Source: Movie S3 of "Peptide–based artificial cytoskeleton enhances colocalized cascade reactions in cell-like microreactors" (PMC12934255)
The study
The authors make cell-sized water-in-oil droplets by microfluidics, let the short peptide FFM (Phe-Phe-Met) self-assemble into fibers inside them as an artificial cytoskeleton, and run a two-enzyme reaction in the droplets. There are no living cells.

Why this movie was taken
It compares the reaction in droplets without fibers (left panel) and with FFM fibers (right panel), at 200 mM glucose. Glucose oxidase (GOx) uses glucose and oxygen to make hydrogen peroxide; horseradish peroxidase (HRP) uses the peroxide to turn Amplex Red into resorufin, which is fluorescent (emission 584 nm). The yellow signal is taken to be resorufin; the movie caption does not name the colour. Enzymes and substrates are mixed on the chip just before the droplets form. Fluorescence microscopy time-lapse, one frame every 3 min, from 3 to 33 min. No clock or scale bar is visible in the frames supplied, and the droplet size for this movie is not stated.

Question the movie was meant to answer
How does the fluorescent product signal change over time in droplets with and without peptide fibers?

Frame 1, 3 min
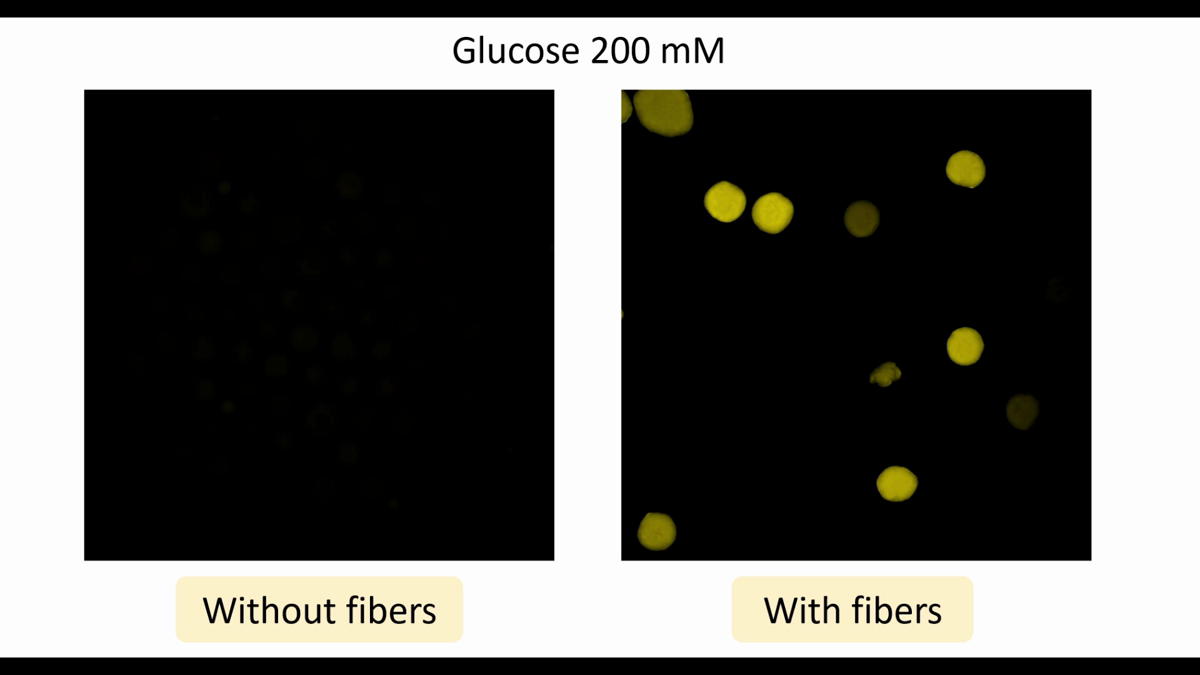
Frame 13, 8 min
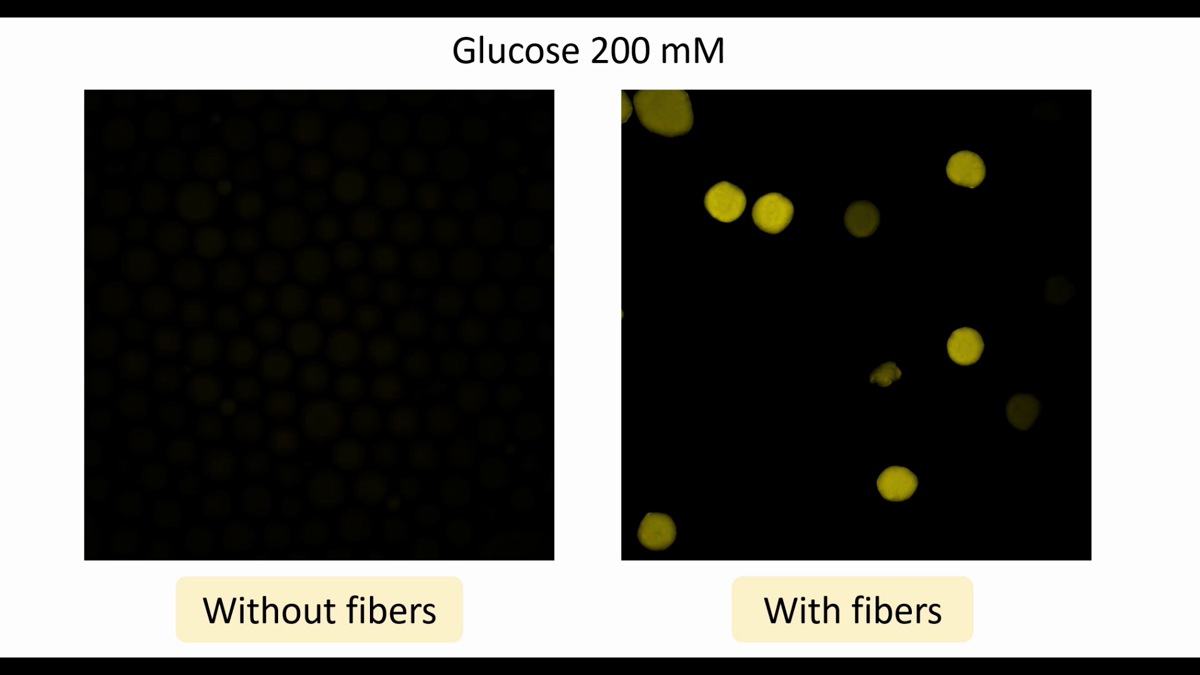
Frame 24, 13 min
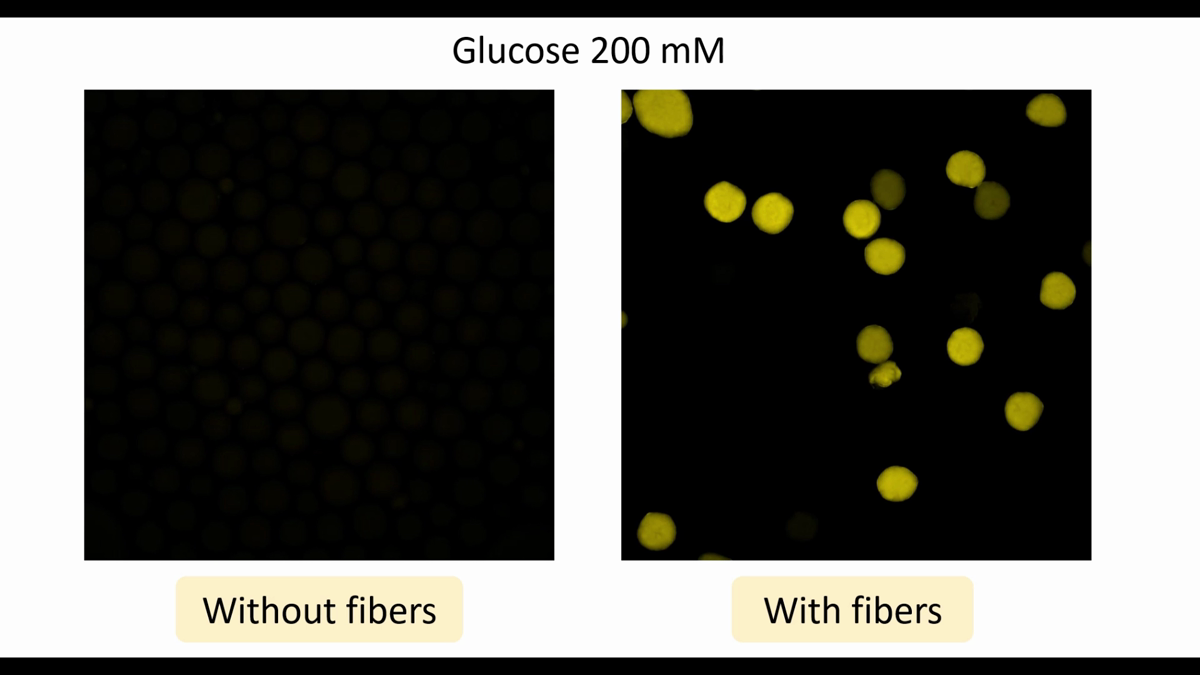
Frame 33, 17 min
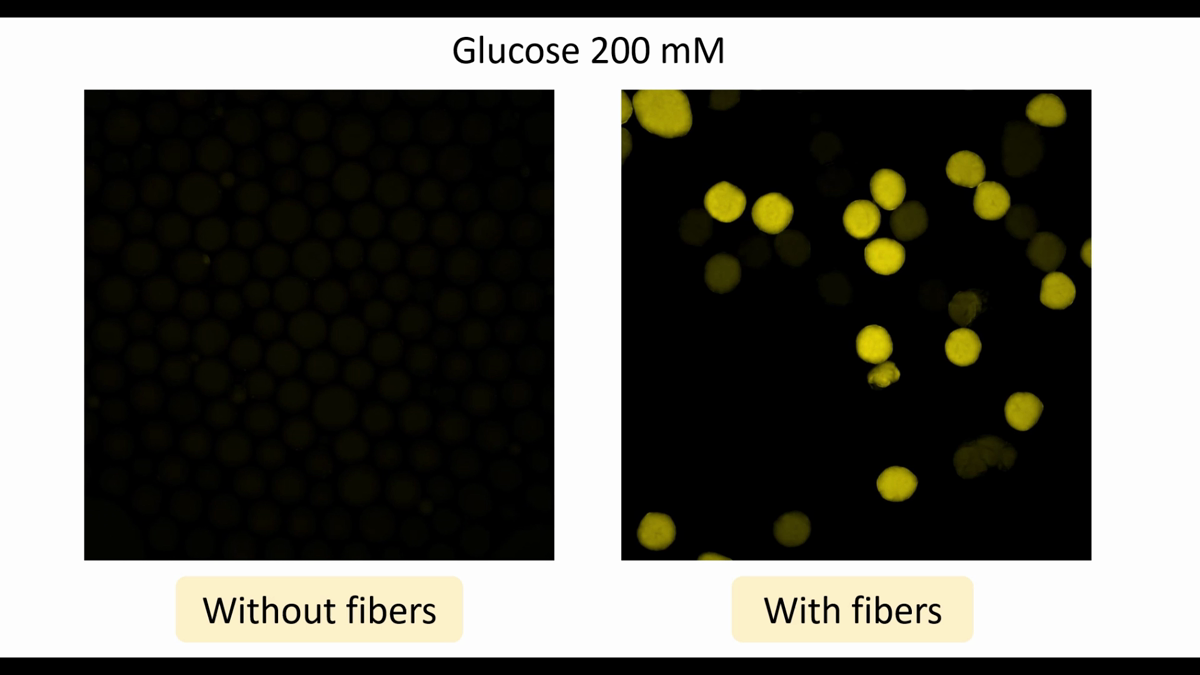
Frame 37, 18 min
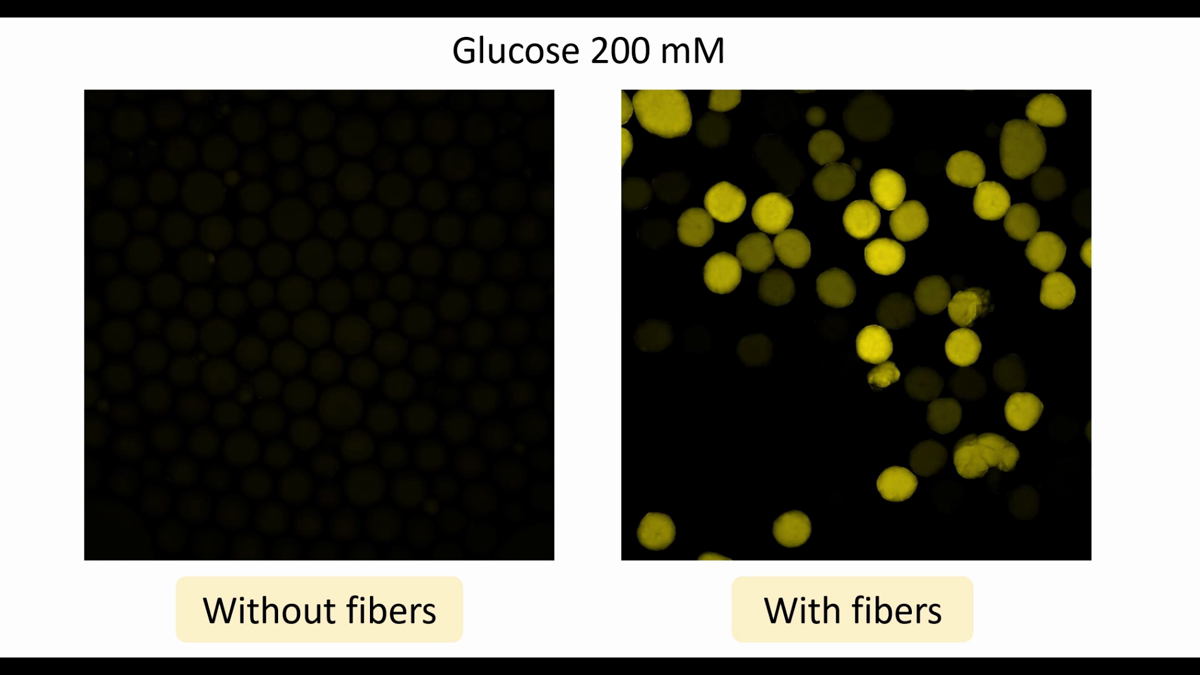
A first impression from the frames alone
Fiber-containing reactors switch on one by one after very different lags, then fill quickly. Seen: each droplet stays dark, fills within about two exposure steps (roughly 3 to 7 min) and stops rising, but onset ranges from before 3 min to almost 30 min among similar-sized neighbors. The rising field signal is therefore largely recruitment of new droplets, and a field average would hide the single-droplet course. Inference: a long variable lag followed by a short rise suggests a threshold, such as a peroxide sink that must be used up, late fiber assembly, or an enzyme-loading limit. A spread in droplet age on collection could produce the same stagger.

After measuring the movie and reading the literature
Fiber droplets light up one by one
In one movie of peptide-fiber droplets, 84 of 93 tracked droplets started dark and then lit after very different waits, but once lit most filled in about 6 to 8 minutes; why the waits differ is not known.

What delays each droplet could not be tested here: that needs droplets of known age, controlled oxygen and stained fibers. What the pixels do show is that the reader's main observation holds. At 200 mM glucose, 84 of 93 tracked fiber droplets began dark and turned on at very different times (middle half 15-21 min, latest 27 min), then rose from 10 to 90% in a median 6.6 min (middle 90% 5.5-7.9), with hardly any relation to lag or size. With a 3-min step this rise is only two samples long. The field average takes 17.4 min for the same rise, so the published curve describes a spread of start times more than the course of a droplet. A shifted template fits well (98%), though it has a free shift and maximum for each droplet.

The droplets are not arriving late. Brightfield in Fig. 5B shows the field full at 3 min, and in Movie S4 rims of still-dark droplets are visible from the start. 'Dark' is partly display: the movie clips its background to zero, and figures at other contrast show faint signal.

Stagger recurs in S4 and in all three panels of S5, but the rest does not transfer fully. S4 keeps a short rise (8.1 min) yet has slow pre-growth, and its slope and maximum increase with lag. S5 rises are long and variable, in poorer data. Spatial order is strong in S4 and S5-31 µm and present in S5-86 µm per droplet, but weak in S3 and not detected in S5-49 µm.

Two causes are about equally likely. Droplets were gathered in a pipette tip before loading and time zero is undefined, so age or loading order could give both time shifts and fronts; the 48-102 min onset range in S5-86 µm argues against age alone. Local supply of oxygen or another molecule fits the fronts, and the authors consider oxygen limiting, but S3 is only weakly ordered. The no-fiber panel is too dim to decide. Photo-oxidation has the right curve but should also act without fibers. Droplet deformation does not predict lag.

Fig. 5B and S18 show the bright-dark mixture; the text read does not discuss it, and plots give averages. So the paper's 'rate' mixes delay with speed. Comparing one field per glucose level, lower glucose goes mainly with a longer delay. An ordinary handling explanation remains open.

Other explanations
1. Droplets entering the field or focus: rejected (about 0.02). Fig. 5B brightfield at 3 min shows the field already full in the same layout as at 30 min; in S4 rims of dark droplets are visible from frame 1 where they later light.

2. Age or loading order (0.38). For: droplets were collected in a pipette tip and then injected into the trap chip; a pure time shift is what age predicts; several droplets are at plateau in the first exposure, hard to square with a 7-min rise unless they are older; loading order can also make a front. Against: if the clock starts at mixing, ages in S3 differ by at most about 3 min yet onset spans 3-27; S5-86 µm onsets span 48-102 min. Time zero is not defined in the methods read. The no-fiber panel (166 droplets, SD 2-4 grey levels) cannot exclude age: its slow rise would hide several minutes of spread.

3. Oxygen or another permeating molecule (0.37). For: spatial order in 3 of 5 fiber fields; the authors invoke oxygen; ammonia crosstalk is known in HFE-7500 droplets. Against: weak order in S3, none detected in S5-49 µm; no oxygen measurement.

4. Neighbour triggering (about 0.1). Odds of lighting beside a bright neighbour: 2.6x in S3, 6.1x in S4, not corrected for the gradient. Residual Moran after a quadratic trend: 0.11 (p 0.08) in S3, 0.18 (p 0.016) in S4.

5. Amplex Red photo-oxidation autocatalysis (about 0.07). Sigmoids with product-dependent delay are published. Against: no-fiber droplets hold some signal but do not run away; equal light dose is assumed, not stated.

6. Fiber timing, peroxide sink, enzyme loading (0.25 together): untested. Droplet aspect ratio, a crude fiber proxy, does not predict lag (rho -0.12, p 0.30, n 75), which goes weakly against fiber amount.

7. Display clipping alone: exaggerates darkness and steepness, but cannot make 20-min offsets.

Probabilities 2, 3 and 6 are for the main cause of the offset; 4 and 5 are possible contributors.

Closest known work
PMC12934255 (source, opened): same data; field averages and stills, no single-droplet lag analysis.
Nearest other paper opened: PMC7954804 (passages): autocatalytic Amplex Red photo-oxidation, a sigmoid whose half-time depends on initial resorufin. Same curve form and dye; differs: bulk wells, continuous light, no droplets or fibers.
PMC7697390 (opened, passages): ammonia gas crosstalk between HFE-7500/PFPE-PEG droplets; a precedent for coupling, different chemistry.
PMC9143811 (abstract only): amyloid nucleation in nanoliter droplets, lag depends on volume; here lag does not depend on area within S3.
PMC5196434 (abstract only): no proximity effect in GOx-HRP; bears on the authors' mechanism, not on staggering.
Left as new: the single-droplet description (variable delay, similar rise in S3/S4) and the spatial order in some fields, both without an established cause.

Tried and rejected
A first segmentation found only 57 droplets; redone with 93. A first S4 crop included white margin; redone with 76. Size and deformation do not explain lag in S3. Contact triggering looked strong until the field gradient was considered. S5-49 µm segmentation is poor (225 objects, area CV 0.95) and late S5 rises are truncated; their lag-rise correlations (-0.47, -0.92) are reported as counter-evidence but not relied on. The no-fiber panel has too little signal to time onsets. In S4 the lag correlates with maximum (0.71) and slope (0.59), perhaps illumination, bleaching or position. Glucose comparison rests on one field per concentration. Literature searches for staggered enzyme onset in droplets found no direct match; they cover titles and abstracts of open papers only.

